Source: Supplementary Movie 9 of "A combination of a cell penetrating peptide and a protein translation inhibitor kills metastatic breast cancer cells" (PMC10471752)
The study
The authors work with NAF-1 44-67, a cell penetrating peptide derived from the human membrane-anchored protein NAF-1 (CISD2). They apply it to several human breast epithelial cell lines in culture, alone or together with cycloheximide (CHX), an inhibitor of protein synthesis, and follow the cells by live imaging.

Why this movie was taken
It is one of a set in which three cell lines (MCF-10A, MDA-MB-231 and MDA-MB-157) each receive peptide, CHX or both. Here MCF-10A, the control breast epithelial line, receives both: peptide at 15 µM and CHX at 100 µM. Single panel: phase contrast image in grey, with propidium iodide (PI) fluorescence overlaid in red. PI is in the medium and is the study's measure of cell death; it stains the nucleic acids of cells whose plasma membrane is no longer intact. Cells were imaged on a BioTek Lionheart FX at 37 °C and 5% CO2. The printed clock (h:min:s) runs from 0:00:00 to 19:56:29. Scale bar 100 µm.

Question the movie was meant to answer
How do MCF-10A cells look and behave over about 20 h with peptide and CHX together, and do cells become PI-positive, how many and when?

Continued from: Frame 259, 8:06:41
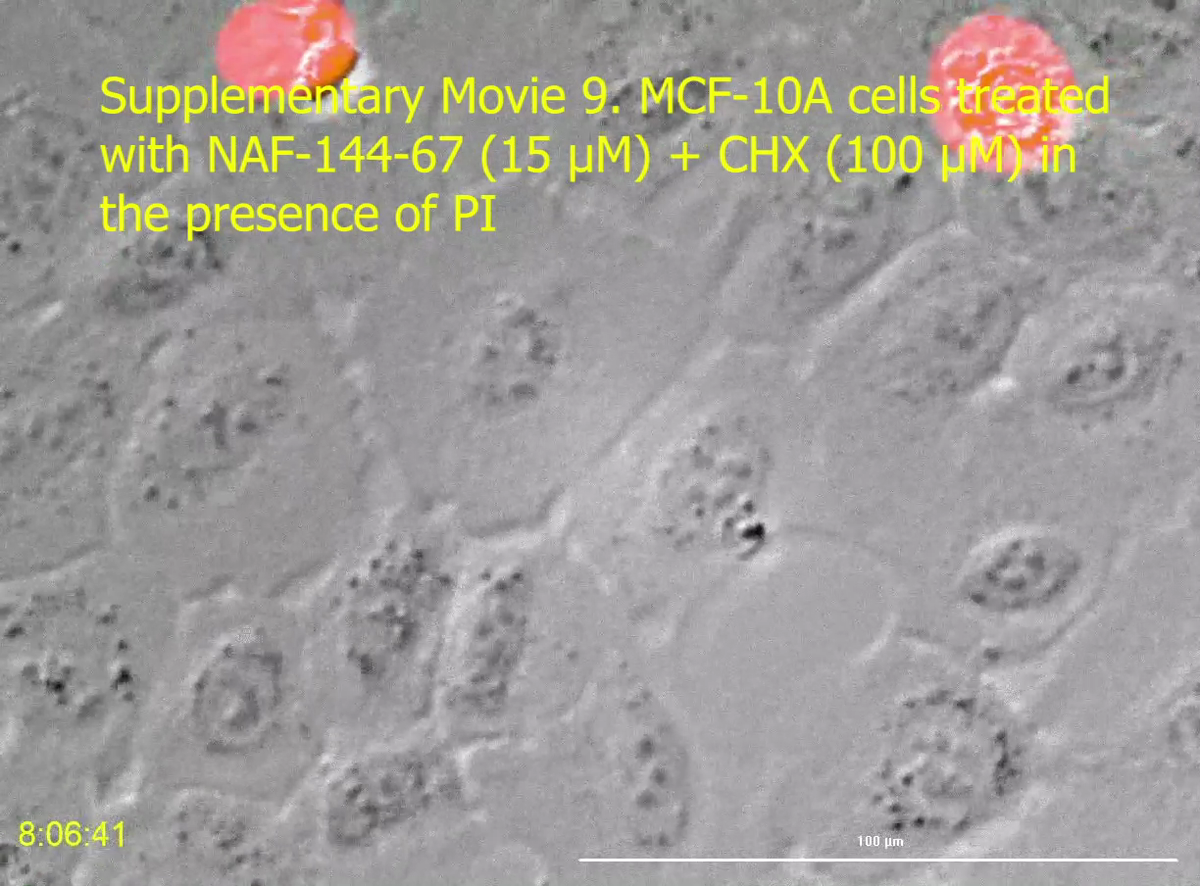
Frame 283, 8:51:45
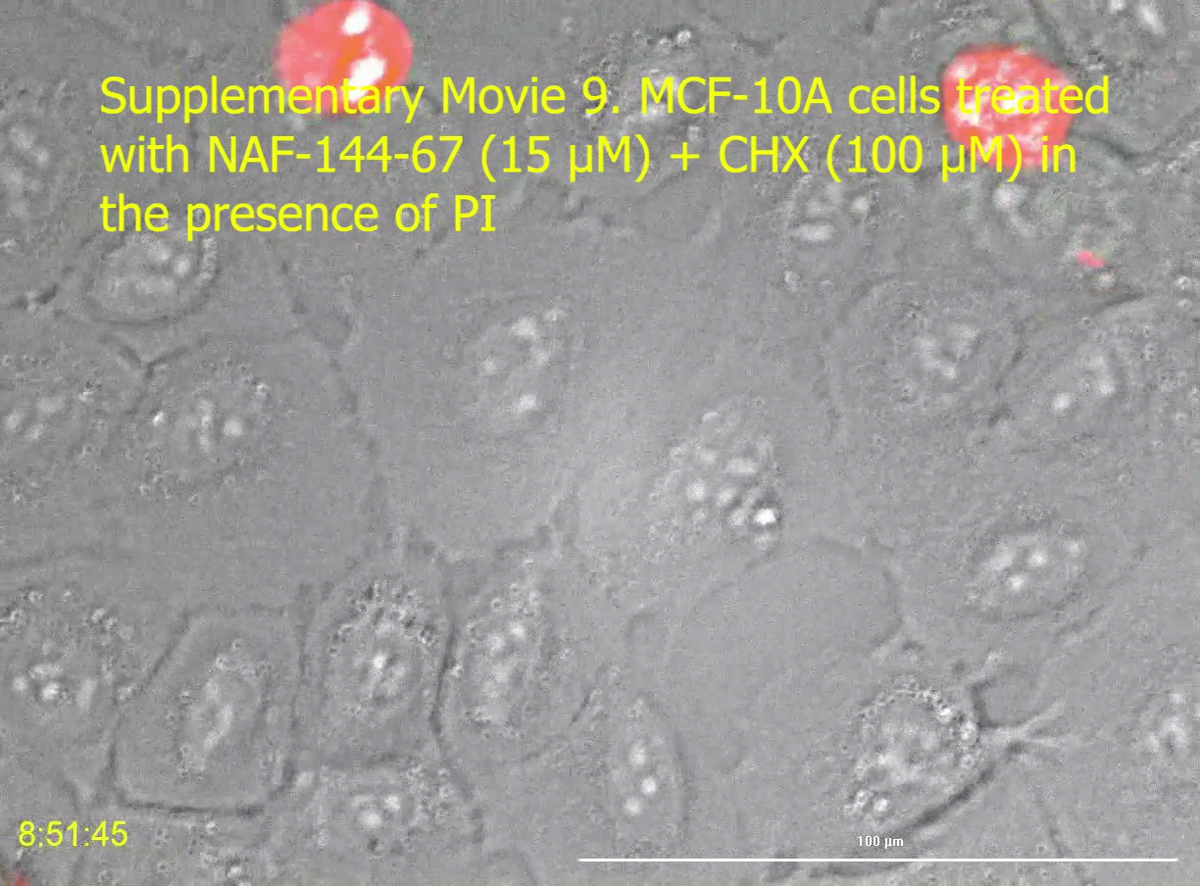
The sheet stays alive and mobile. One cell, beside the lower right of the lamella, now ends in branched, tapering strands. By 8:29 the strands stood clear of the dish, and they have since shortened and changed their branching while the cell body stayed spread. They are probably retraction fibres, left where actomyosin pulls an edge back from persistent adhesions, though focus may have hidden them earlier. Without rounding or blebbing, this looks like margin remodelling rather than death.

The PI speck is visible again, as expected after a loss of focus. From 8:13 to 8:51 it moved steadily about 10 µm past a PI-negative cell, as expected for debris carried on or inside a living cell. The upper left dead cell also slid about 10 µm, perhaps moved by its neighbours. The PI signal at the lower left edge is the remains of the first cell that died, which has been slipping out of view for hours, so it is not a new death. No living cell in view turns PI-positive.

Nucleoli remain distinct, but their new brightness reflects focus.

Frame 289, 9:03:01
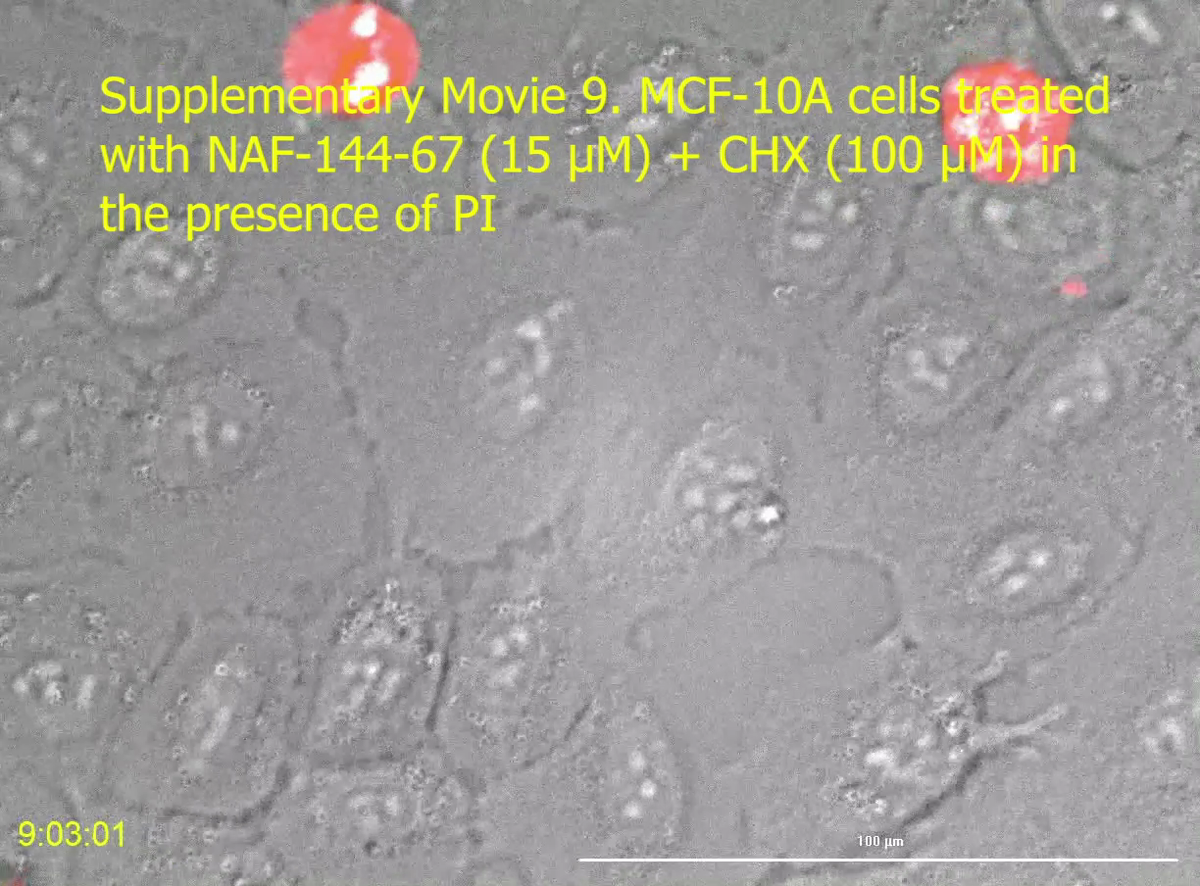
The sheet keeps living with little change over these 11 minutes: every spread cell excludes PI and retains its nucleoli, and the repeated contrast reversals follow focus.

The clearest movement is the PI speck, which travelled about 5 µm around the lower edge of a PI-negative cell's perinuclear region. Its course beside that nucleus strengthens the idea that the cell carries it, either internally or on its surface. It dimmed and recovered with focus, so this is not degradation. The nearby dead cell moved about 2 µm in a similar direction, so neighbour motion could contribute.

The branched strands of the lower cell persist while its body remains spread, consistent with retraction fibres whose adhesions still hold. The arc-shaped margin barely moves. I earlier assigned it to the large central cell's lamella, but it bows toward that cell's nucleus, so it could instead be a neighbour's leading edge or the border of bare dish.

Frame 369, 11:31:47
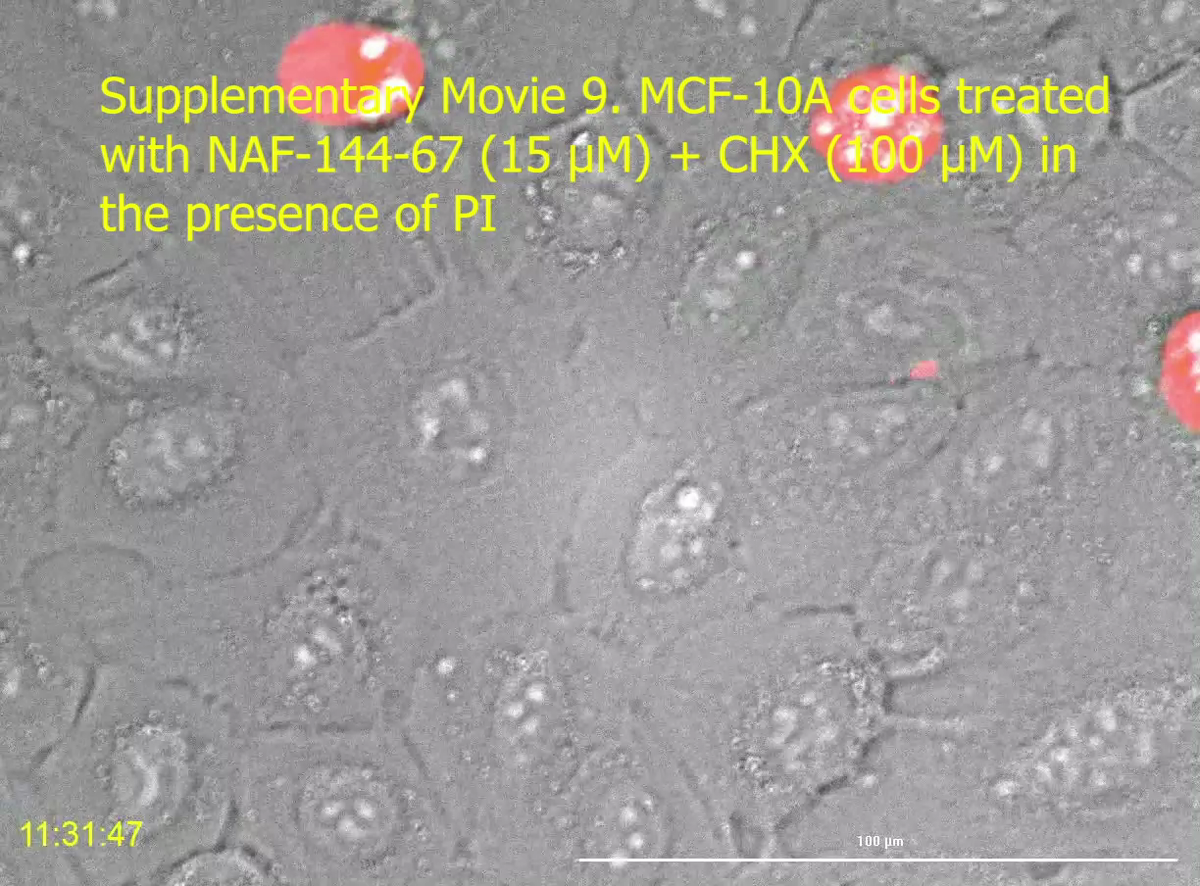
The sheet is still alive and flowing collectively, and no cell in view turns PI-positive. Cells on the right moved about 10-30 µm leftward while the upper left dead cell stayed nearly still, so this is cell movement, not stage drift. A dead cell appears at the right edge by 11:09, already swollen and PI-filled, and advances about as fast as its neighbours. It was probably carried in, so its time of death is unknown.

The PI speck kept roughly its place beside one nucleus as that cell moved nearly 30 µm, strengthening the case that the cell carries it. The engulfed inclusion shifted from one side of its host's nucleus to another as the nucleus changed orientation, perhaps through nuclear rotation or microtubule-based transport.

The arc-shaped margin has given way to straighter seams, suggesting neighbours closed in over that region. The branched strands travelled over 10 µm with their cell, so my idea that they are firmly anchored retraction fibres is weaker; they may release and reattach, or be protrusions.

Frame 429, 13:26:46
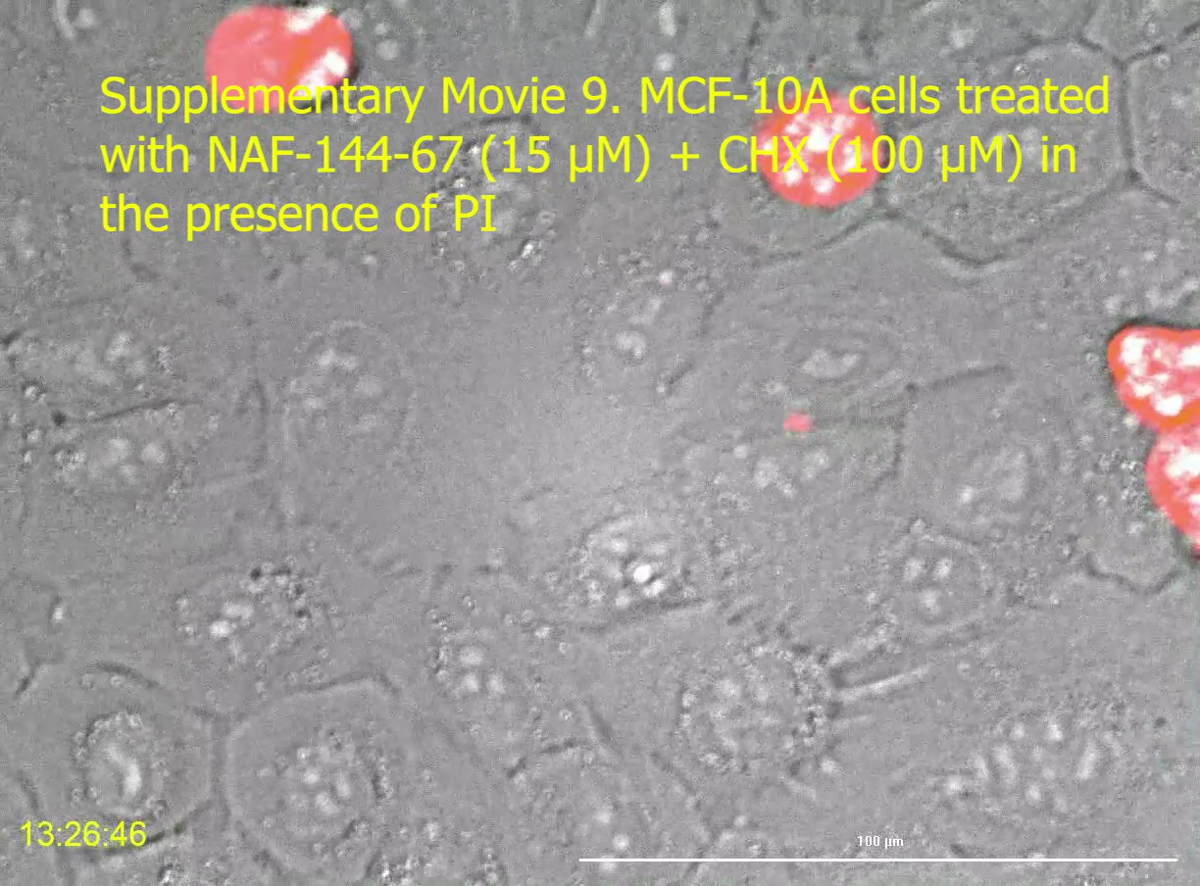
The MCF-10A sheet is still alive, with living cells sliding past one another and packing more tightly. No cell turns PI-positive within view. A second PI-filled body enters beside the right-edge dead cell by 12:28, already dead on arrival.

Neighbouring cells shift leftward by different amounts, about 5-20 µm. The upper dead cells also move 10-12 µm, so some of this could be shared drift. A smooth, granule-free oval among the left cells narrows from about 22 to 16 µm between 11:32 and 12:28. It is probably a gap being closed by crawling edges or an actomyosin ring, but it then slides partly out of view at the field's edge, so complete closure is not shown. Polygonal borders stand out at the upper right and lower left, and one bows into the cell below it, suggesting junctions under tension, although focus affects their visibility.

The PI speck slid about 11 µm past the upper nucleus, along the seam with the lower cell. That weakens my claim that it stays beside one nucleus: it may sit in the lower cell or in the cleft between them.

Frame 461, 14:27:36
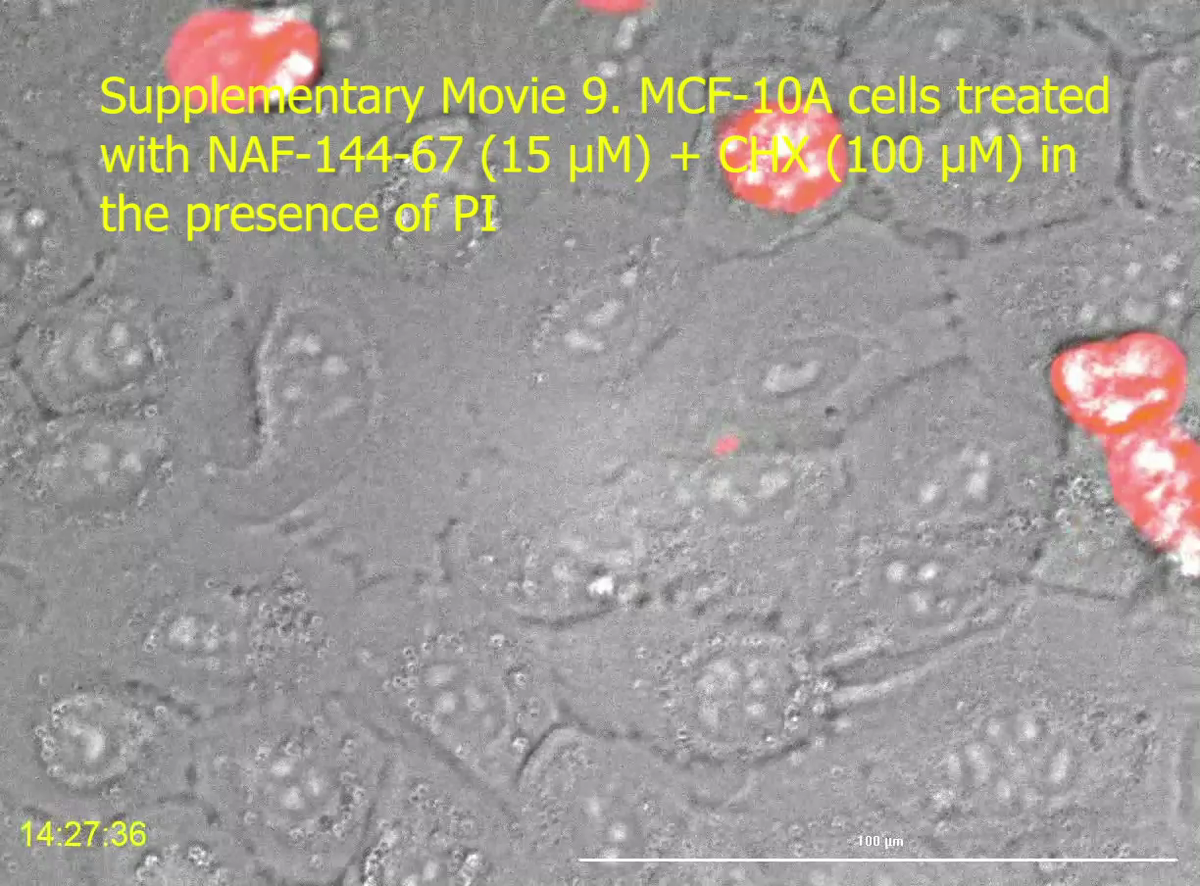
The sheet is still alive and is trading contacts locally as it shifts. Most nuclei and dead cells move about 4-8 µm leftward together, so part of this is shared drift. Against it, the cell left of the right-hand dead pair turns its angular upper margin into a broad arc that advances into its neighbour, while the old corner beside it fades. Nearby, a three-cell corner opens into a small clear patch from about 14:05, perhaps a gap where contractile margins pull apart. Among the left cells, a thick curved edge develops beside one nucleus from 13:35, probably a retracting or folded margin; that nucleus keeps its nucleoli and excludes PI.

The lower cell's strands extend over 10 µm outward while its body barely moves, so protrusions or folds now fit better than retraction fibres. The PI speck moves about 12 µm, farther than either adjacent nucleus, so its host stays uncertain.

A PI-positive body appears at the top edge, already stained; no cell is seen converting.

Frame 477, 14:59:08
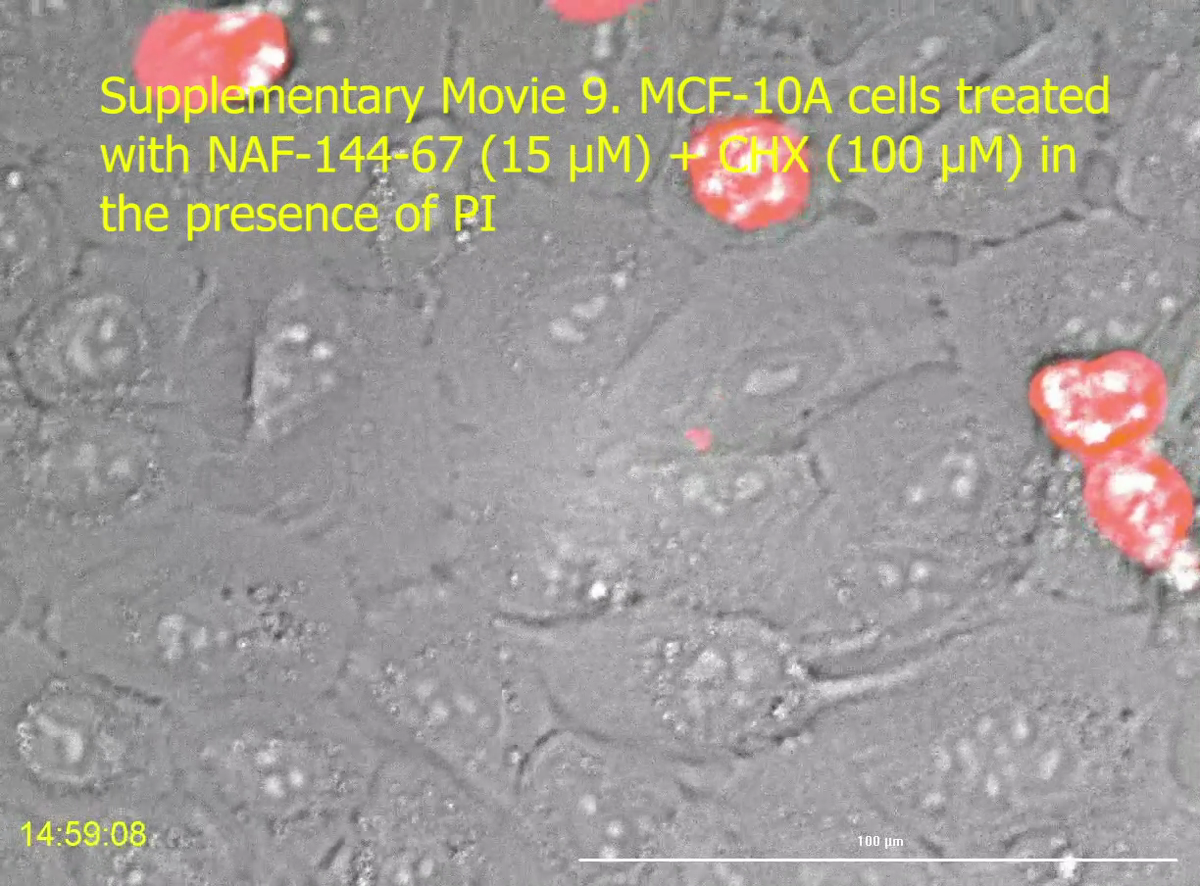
The MCF-10A sheet remains alive, and its main change is local opening where cells meet. The three-cell corner patch noted earlier widens from about 7 to 10 µm. Two similar patches become clearer further along the same cell's margin, one toward the upper dead cell and one at the next corner. In other epithelia such corners concentrate tension, so contractile neighbours are probably pulling small clefts open. Loss of junction proteins under CHX could contribute, though this movie cannot test that, and focus affects how sharp the patches look.

Among the left cells, the thick curved margin straightens, and by 14:43 the cell region beside it has narrowed into a wedge around its nucleus. This probably reflects edge retraction or folding; nucleoli persist and PI stays out, so it is not evidently dying.

The PI speck moves about 5 µm, much like both adjacent nuclei, so its host remains unresolved. The lower cell's strands now converge on a thicker stalk. No living cell turns PI-positive.

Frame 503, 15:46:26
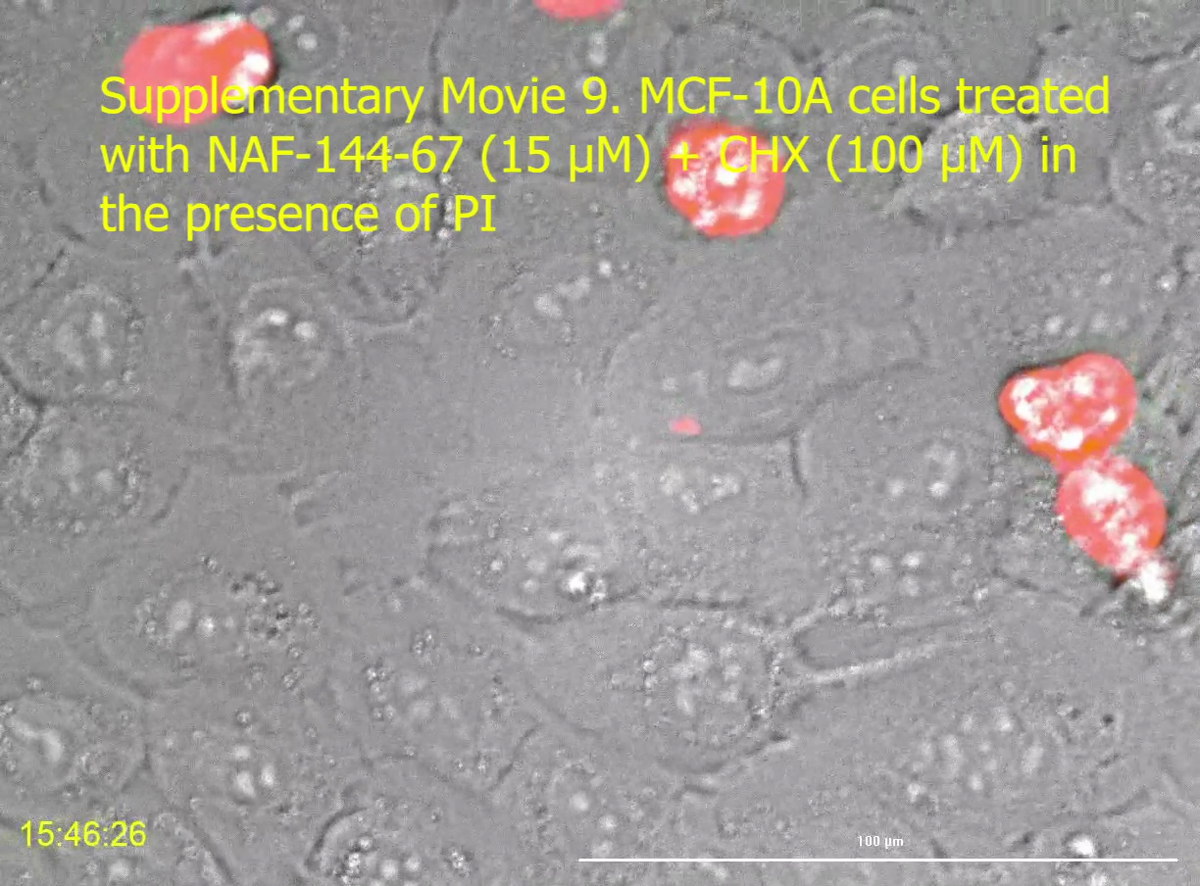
One living cell, between the upper dead cell and the right edge, contracted sharply, pinched into two lobes and began to flatten without taking up PI. The clefts noted earlier lie along its margin, so its own contractility probably helped open them. By 15:21 its body had thickened and brightened inside dark margins. At about 15:32 a waist formed across it, and by 15:35 a compact lobe about 20 µm wide had parted from a smaller, flatter one. Short radial threads below the compact lobe by 15:39 are probably retraction fibres, left on adhesions as actomyosin pulled the margin in. By 15:46 both lobes are respreading, with a dark constriction between them.

This could be a late division. Against an ordinary mitosis, the cell stayed angular until it pinched, and bright nucleolus-like spots were still present at about 15:03. A binucleate cell splitting, or two overlapping cells coming apart, would look similar, and the caption hides part of the event. Without blebs or PI entry, death is unlikely.

Among the left cells, the wedge has relaxed into a rounded perinuclear region with clear nucleoli and its thick margin has gone, supporting reversible retraction or folding. No cell becomes PI-positive.

